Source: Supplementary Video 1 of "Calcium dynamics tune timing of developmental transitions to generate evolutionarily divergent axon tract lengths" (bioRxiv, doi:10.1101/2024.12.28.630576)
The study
The authors grow human and mouse brain organoids from embryonic stem cells, slice them, and place the slices in micropatterned devices where axons grow out into a channel as a tract. They compare axon growth and calcium activity between the two species.

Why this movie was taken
It is the human example at an early stage (day 69; slices are normally cut at day 55), to be compared with a mouse tract at a matched stage. No drug treatment is mentioned. The axon tract expresses the calcium sensor GCaMP7f (delivered by AAV1; brighter when calcium rises). One panel, single confocal plane, spinning disk microscope, 60x water lens, 37 °C. Intensity is shown in false colour, apparently from dark blue/purple (low) to yellow/white (high); no colour key is given. One frame per second, 0 to 300 s on the printed clock. Scale bar 10 µm. The paper does not identify the bright round objects.

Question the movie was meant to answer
Does the calcium signal in the axons change over these five minutes, and if so where, when and for how long?

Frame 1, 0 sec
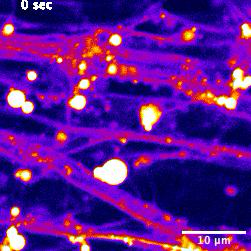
The system is a living tract of human axons that have grown out of a day-69 brain organoid slice, with their cell bodies presumably back in the slice. Axons at rest hold cytosolic calcium very low, with pumps in the plasma membrane and endoplasmic reticulum. An action potential opens voltage-gated channels and calcium enters briefly; release from internal stores or local influx can produce slower, more confined rises. GCaMP7f reports either as brightening, though at one frame per second brief single-spike signals could be missed or blunted. The recording asks whether such rises occur without added drugs, and whether they fill whole axons or stay local.

At time zero the axons run roughly parallel in loose bundles that split, merge and cross. Most carry a modest, fairly even signal along their length, with small brighter spots that may be varicosities or organelle-rich sites. One thin fibre at the edge of the field is brighter than its neighbours along much of its visible path, from either higher calcium or more sensor. The round bodies, up to about 5 µm across, could be axonal swellings, blebs or debris; many are saturated, so further calcium rises there would be hidden. A single frame cannot separate resting from active axons.

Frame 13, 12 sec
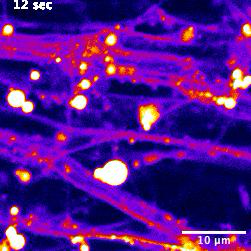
One axon, or a few tightly apposed ones, in the upper bundle produces a clear calcium transient. GCaMP7f in a fibre beyond the bundle's dense node is at baseline at 8 s, rises within one frame along about 14 µm at 9 s, peaks at 10 s at nearly one and a half times its earlier signal, stays high at 11 s and is falling at 12 s. The whole lit length rises together and parallel fibres barely change, so moving cargo or a focus shift is unlikely. Spontaneous firing that opens voltage-gated channels fits best. In fly visual neurons this sensor loses half its signal in about 0.3 s (PMC10060165), so a plateau of about 3 s suggests a burst or prolonged entry rather than one spike; release from internal stores is not excluded.

Axons also move material. A small bright spot on the central bundle travels about 1.3 µm in steps, roughly 0.1 µm/s. In the fibre just below, an elongated swelling moves the same way by a similar distance and leaves a small spot behind. A round body near the upper bundle moves the opposite way by about 0.6 µm, so stage drift cannot explain all of this. Motor-driven cargo distending thin axons is plausible, though the sensor does not identify it.

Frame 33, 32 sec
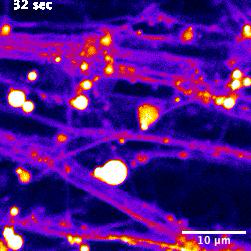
The upper-bundle axon finishes clearing its calcium. Its GCaMP7f signal, already falling at 12 s, is near baseline by about 16 s along the whole lit length, as expected if pumps and exchangers act everywhere at once. A weaker, flickering rise appears between 21 and 26 s in the lower axon, confined to its last 2 µm or so at the edge of the field; it is probably calcium entering locally or the end of an event centred outside the field, but small spots beside it make this uncertain. No other axon shows a clear transient.

Transport reverses. The spot on the central bundle goes a little farther until about 18 s, then backs up about 1.9 µm by 32 s, returning past its starting point. In the fibre below, the swelling also turns round, retreating about 1.4 µm and becoming rounder. Its neighbour in that fibre moves away from it by about 1 µm until 22 s, then partly returns. Such reversals, not in step with one another, fit cargo pulled by opposing kinesin and dynein better than bulk drift.

Several round bodies dim from saturation while the largest stay saturated. Falling calcium, a focus shift or bleaching could explain this. The faint body in the gap vanishes within 3 s, which favours loose material.

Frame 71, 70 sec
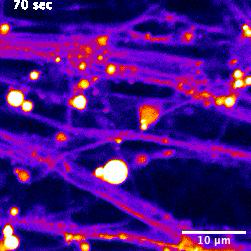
No axon produces a clear calcium transient between 32 and 70 s. GCaMP7f drifts slowly down along most bundles without any fibre brightening along its length, so entry either stops or stays too small or brief to register at one frame per second.

Transport alternates between runs and pauses. In the fibre below the central bundle, the outer swelling runs steadily about 2.7 µm toward its neighbour from about 33 to 57 s, then stops. A small spot near the triangular body creeps, then leaves after about 42 s and appears to pass the body along a thin process at about 0.7 µm/s, fast enough for motor-driven cargo. The central-bundle spot moves out and back once more by about 40 s and then almost stops, so pausing is part of the behaviour, probably as motors detach or oppose one another.

The triangular body and many smaller round bodies dim gradually together. Such a shared, slow decline favours bleaching or focus change over separate calcium events, though calcium falling in damaged swellings remains possible.

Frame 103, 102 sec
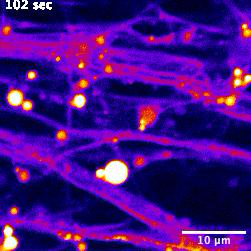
An axon in the lower crossing bundle becomes active, with a clear calcium transient and a smaller one before it. GCaMP7f rises weakly in it at 78 and 79 s, then again from 92 s, peaking at 94 s along about 8 µm from the edge of the field and returning near baseline by 96 s. The lit path follows one fibre, leaves no bright object behind and recurs in the same place, which fits spontaneous spiking or a short burst followed by clearance. At 93 s the signal is nearly full at the field edge but weak farther in, and the inner part catches up a second later. A spike would cross this distance within one frame, so this may be a slower spread, as in store release, or only an uneven rise toward threshold.

In the short process at the edge of the upper gap, a bright spot appears to join an elongated swelling by about 75 s, and by 97 s the two have separated again. Signal that redistributes without spreading fits cargo or cytoplasm moving through a varicosity better than calcium entry. The central-bundle spot moves only about 0.5 µm before stalling.

Most smaller bodies and the triangular one keep dimming, but a body just above the lower axon crossing brightens slightly, so bleaching alone is less likely; focus or tissue movement probably contributes.

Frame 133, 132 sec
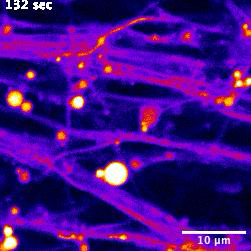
Two separate axons now fire calcium transients. The lower axon repeats its earlier event, rising from 113 s, peaking at 115 s along about 7 to 8 µm and recovering by 117 s. Then an axon that leaves the upper bundle along the edge of the upper gap, at baseline at 116 s, brightens along about 11 µm at 117 s and is nearly back by 120 s. It rises again at 130 s, peaks at 131 s along about 20 µm at more than twice its resting signal in the brightest stretch, and is falling at 132 s. Neighbouring fibres stay dim and each lit path follows a single fibre, so focus shift or drifting cargo is an unlikely cause.

Spontaneous spikes or short bursts would open voltage-gated channels along each axon, with pumps then clearing the calcium. In the second upper event the stretch beside the gap is well lit at 130 s while the stretch inside the bundle is only starting and catches up at 131 s. That could be a spread far slower than a spike, pointing to store release, or simply a weaker response inside the bundle crossing detection later.

Elsewhere the bundles show only a faint, doubtful brightening in an upper fibre at 106 s, and many round bodies keep dimming, including one previously saturated.

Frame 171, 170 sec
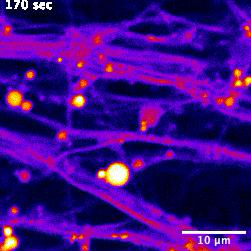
The active axon in the upper bundle clears its second calcium transient and returns to rest. GCaMP7f, already falling at 132 s, is low by 135 s and at baseline by about 136 s, so this rise lasted about 6 s from its start at 130 s, longer than the first. The whole visible length dims without leaving a bright remnant moving along the fibre, which fits pumps and exchangers clearing calcium everywhere at once, rather than cargo passing through. A dimmer varicosity remains on its path. Neither this axon nor the lower one rises again by 170 s, so the activity looks like loose clusters of events followed by quiet, not steady rhythmic firing, although very brief or weak events could be missed at one frame per second.

No neighbouring axon shows a comparable transient. Along the lower axon, elongated bright patches break into smaller spots, probably shifting cargo or cytoplasm. The triangular body and several round bodies keep dimming. Faint objects in the lower gap drift, change shape and disappear, again favouring loose material.

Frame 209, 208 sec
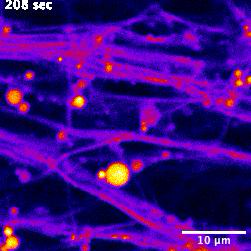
The axons return to a quiet stretch: no fibre shows a clear calcium transient between 170 and 208 s. The upper-bundle axon has now shown no rise for about 70 s and the lower axon for about 90 s, so spontaneous activity comes in sparse clusters with long gaps, although very brief or weak rises could be missed. Slight brightening and sharper separation of fibres in the upper bundle are too weak and gradual to call firing; small tissue or focus movements probably contribute.

The round bodies change most. The largest, saturated until now, dims steadily and becomes readable from about 190 s, and its neighbours and the triangular body also fade, while the bundles largely hold their signal. One possible reason is that axons replace bleached sensor by diffusion from beyond the field, whereas sealed-off blebs cannot. Falling calcium inside the bodies remains possible.

Transport is subdued: the spot on the thin process beside the largest body creeps only about 0.5 µm.

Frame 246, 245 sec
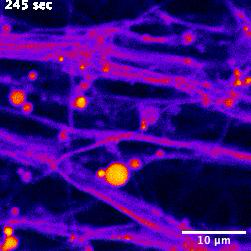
Axonal activity probably resumes faintly after a long quiet stretch. In a fibre along the lower edge of the upper bundle, near the far cluster of round bodies, GCaMP7f rises abruptly along about 4 to 5 µm at 234 s, partly falls, rises again at 238 s and is near baseline the next second. Both rises light the same short path with the same bright spots and nothing travels away, which fits two brief calcium entries, perhaps single spikes or short bursts, better than passing cargo; a focus flicker is less likely because other fibres do not brighten with it. The upper-bundle axon that fired around 117 and 131 s stays silent.

The round bodies keep losing signal. The largest fades gradually while the main bundles nearly hold their level, again fitting bleaching of trapped sensor, though slowly falling calcium remains possible.

The network also deforms slowly. Several bodies beside the left part of the tract move together by about 0.5 µm, while the largest body and its neighbours shift slightly the opposite way. Uneven tension or tissue relaxation could do this; uniform stage drift could not. The spot on the thin process creeps about 0.9 µm toward the largest body, so slow transport or a sliding varicosity probably contributes. In the upper gap, a diffuse swelling becomes rounder without spreading signal along its fibre, which favours reshaping or focus change over firing.

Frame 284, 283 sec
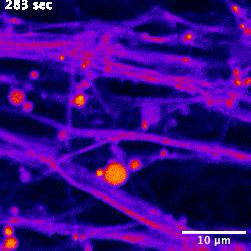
Another fibre in the upper bundle probably produces a calcium rise. Along the lower strand just beyond the bundle's dense node, GCaMP7f climbs from about 257 s, is highest at 259 and 260 s along about 9 µm, and is near baseline by 263 s. The lit length rises and falls in place and nothing moves along it, which fits brief firing followed by clearance. The evidence is weaker than for the earlier transients, because some fibres elsewhere brighten slightly at the same moment, so a small focus change contributes. No other fibre shows a clear rise, and the axon that fired at 117 and 131 s stays quiet.

Local changes continue without spreading. The spot on the thin process beside the largest body reverses, moving about 0.6 µm away from it, mostly after about 265 s, while the adjacent body barely shifts. Reversal fits bidirectional transport or a sliding varicosity better than a steady tissue pull. A varicosity at the edge of the upper bundle loses its bright core, whereas the swelling in the upper gap regains one; cargo redistribution or focus probably explains both.

The short side process between the central bundle and the largest body becomes fuller, and a thin fibre emerges nearby. Reshaping or entry into the focal plane could do this; growth is not established. The largest round bodies keep fading, still consistent with bleaching.

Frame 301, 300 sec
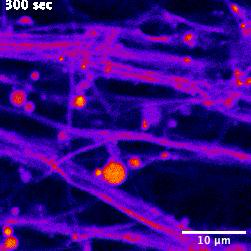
The fibre at the far end of the upper bundle that brightened at 234 and 238 s probably produces another brief calcium rise just before the movie ends. GCaMP7f is near baseline in it at 296 s, brighter along at least 7 µm at 297 s, clearly lower at 298 s and near baseline by 299 s, so the rise lasted only 1 to 2 s. All of the lit stretch rises in the same frame, it includes the same spots as before and no bright object travels away, which fits a spike or short burst followed by clearance. It remains patchier than the strongest transients, and a slight focus change may contribute.

Transport also continues: an elongated swelling at the outer edge of the upper bundle runs about 2.5 µm by 292 s, pauses, then backs up about 0.7 µm. That run, pause and reversal again suggests opposing motors. The spot near the largest body creeps a little farther away, while the largest bodies barely change.

Over five minutes, then, calcium activity is sparse, brief and confined to individual fibres in different bundles, with no tract-wide wave.

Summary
Axons in this human organoid tract keep cytosolic calcium low with pumps and exchangers. Brief entry, or release from internal stores, raises it, and GCaMP7f reports the change. An upper-bundle fibre lit along about 14 µm from 9 s and recovered by about 16 s. The lower axon rose weakly at 78 s and clearly at 94 and 115 s. An axon leaving the upper bundle rose at 117 s along about 11 µm and at 131 s along about 20 µm. All fibres then stayed quiet until about 234 s, when a fibre at the far end of the upper bundle probably gave brief rises at 234, 238 and 297 s; another upper strand probably rose at 259 s. Neighbours stayed dim in the clear events, which fits spontaneous firing of single axons, though store release is not excluded. Meanwhile small spots and swellings ran, paused and reversed, as expected of motor-driven cargo. Most round bodies faded strongly while the bundles lost only about a fifth to a third of their displayed signal, mostly in the first 100 s; bleaching is the likeliest cause, with focus changes or falling calcium also possible.

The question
Yes: calcium changes, but in individual fibres and briefly. Five rises are clear: one upper-bundle fibre at 9 to 13 s, the lower axon at 92 to 95 and 113 to 116 s, and an upper-bundle axon at 117 to 119 and 130 to 135 s. Weaker, probable rises occur at 21 and 78 s in the lower axon, at 234, 238 and 297 s in one far fibre, and at about 259 s in another strand. Most last 1 to 6 s and cover 4 to 20 µm of the visible path. No tract-wide wave occurs, and about 100 s pass without a clear event. The bright fibre along the lower edge dims throughout, but bleaching, focus or falling calcium could each explain that. Single spikes may have been missed at one frame per second, and the movie cannot establish the cause of the rises or any species difference.

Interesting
1. Active fibres repeat: the lower axon about 21 s apart, the upper one 14 s apart, the far fibre 4 s apart. The rises outlast what one spike would probably give, so short bursts or prolonged entry are likely. In the study's companion human day-69 movies, the same kind of fibre-length rise was frequent with DMSO and rare with nimodipine; one field each, but this favours L-type channel entry. Voltage imaging, tetrodotoxin and repeated nimodipine trials would test it.

2. In two events, at 93 and 130 s, one stretch of the axon lit about a second before the next. If real, this is far slower than a spike and suggests store release; uneven sensitivity could mimic it. I am not confident. Imaging at 100 frames per second, with and without store depletion, would decide.

3. Round bodies lost much more signal than axons, and also faded in the DMSO movie. They may be sealed blebs that cannot replace bleached sensor, or damaged swellings whose calcium is falling. I am moderately confident of the difference, less so of the cause. Photobleaching recovery, a calcium-insensitive co-label and z-stacks would test this.

4. Cargo-like spots reversed: one on the central bundle went out about 1.5 µm and came all the way back within 32 s. Large cargo may distend immature axons as it passes. I am confident of the motion; the cargo is unknown. Labelling mitochondria and lysosomes, and inhibiting kinesin or dynein, would identify the cargo and motors.

